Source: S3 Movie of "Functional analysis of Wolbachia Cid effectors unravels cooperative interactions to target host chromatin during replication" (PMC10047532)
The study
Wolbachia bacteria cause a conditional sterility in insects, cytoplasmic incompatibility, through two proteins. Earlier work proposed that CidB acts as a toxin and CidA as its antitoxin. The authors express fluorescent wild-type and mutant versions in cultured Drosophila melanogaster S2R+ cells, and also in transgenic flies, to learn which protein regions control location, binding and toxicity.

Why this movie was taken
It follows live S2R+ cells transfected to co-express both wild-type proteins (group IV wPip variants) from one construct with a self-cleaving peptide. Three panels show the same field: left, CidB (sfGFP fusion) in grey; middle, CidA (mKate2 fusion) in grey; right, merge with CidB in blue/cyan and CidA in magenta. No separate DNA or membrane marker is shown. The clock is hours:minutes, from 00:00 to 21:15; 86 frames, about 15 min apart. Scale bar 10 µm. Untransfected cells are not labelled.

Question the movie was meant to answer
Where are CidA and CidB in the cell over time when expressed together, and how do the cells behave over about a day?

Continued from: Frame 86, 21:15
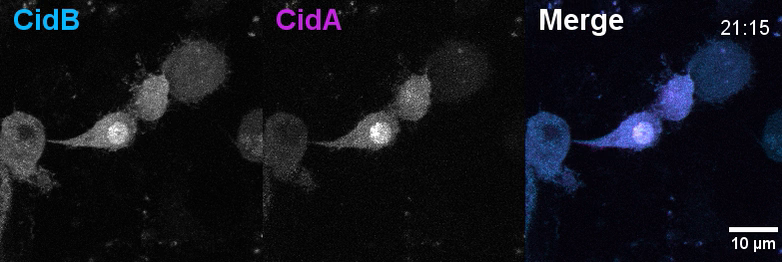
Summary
These fly cells make CidB and CidA from one transcript, and the location of both proteins follows the cell cycle. At 00:00 the mother's nucleus held only about one seventh of the cytoplasmic CidB level and about two fifths of the CidA level. By 00:30 it had entered mitosis and both proteins coated its condensed chromosomes, probably because the opened envelope gave cytoplasmic protein access to chromatin. The chromosomes aligned at 01:00 and had separated by 01:15. Both proteins then faded from the daughter nuclei, CidB further than CidA, so from about 02:30 a CidA-rich central zone marks each probable nucleus.

The daughters stayed motile. The dimmer one moved in and out of view and was last clearly seen at about 10:15, apparently intact. In the other, nuclear CidB declined gradually through interphase, from about the cytoplasmic level at 04:00-05:30 to about 0.8 at 10:00, 0.7 at 15:30 and 0.5-0.6 at 19:45. It re-entered mitosis by 20:00, again with both proteins on its chromosomes. By 21:15 one resulting cell was releasing them; its presumed sister showed only a faint CidA-rich patch, so equal segregation in this second division is unproven.

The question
The movie answers location clearly for one lineage. CidB and CidA share the interphase cytoplasm, CidA is also nuclear (00:00, 14:15, 17:30), and both load onto mitotic chromosomes (00:30-01:15, 20:00-20:30), then leave as nuclei reform (01:30-03:00, 21:15). In the study's movie of CidB without CidA, CidB is instead concentrated in interphase nuclei, so CidA probably keeps most CidB cytoplasmic until the envelope opens. That fits extracts in which CidA binding removes CidB's contact with karyopherin-α (PMC6881146).

It answers behaviour partly. Co-expressing cells survived, crawled and divided, with no visible death, and both mitoses took about 45 minutes from envelope opening to separation. In the CidB-only movie the two cells followed blebbed or broke up within about seven hours. The contrast supports protection by CidA, but it is a separate recording of very few cells. Only one lineage was followed here, several cells left view, and the second division's outcome is uncertain. Without a DNA marker, chromatin is inferred from shape and movement, and overlap does not prove binding.

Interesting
1. Nuclear CidB fell slowly for some seventeen hours and never returned to the mother's level. CidB trapped at envelope reformation may be exported slowly or remain bound, whereas the mother may not have divided since expression began. A dimmer edge cell, probably just divided at 12:15, already had a CidB-poor nucleus by 13:00, so the rate may depend on dose. Confidence is moderate, because overlying cytoplasm raises the nuclear reading. Z-stacks with a DNA or lamin marker, plus export inhibition, would test this.

2. CidA foci without matching CidB, often two on opposite sides of the nuclear zone, recur from about 07:00 and travelled with the nucleus (17:00-19:45). They could be chromatin-bound CidA or nuclear bodies; the study's Z-stacks place CidB partly on heterochromatin beside the nucleolus. Confidence is moderate, since vesicles can lie over the nucleus and mKate2 outlasts GFP in lysosomes. Swapping the tags and adding nuclear and lysosomal markers would distinguish these.

3. The reforming nucleus becomes CidA-rich in both first-division daughters (02:00-03:15) and again at 21:15, so the pair may separate on mitotic exit. Confidence is low to moderate, from three nuclei with earlier saturation. Unsaturated imaging of many divisions, with FRET and binding-deficient mutants, would test it.

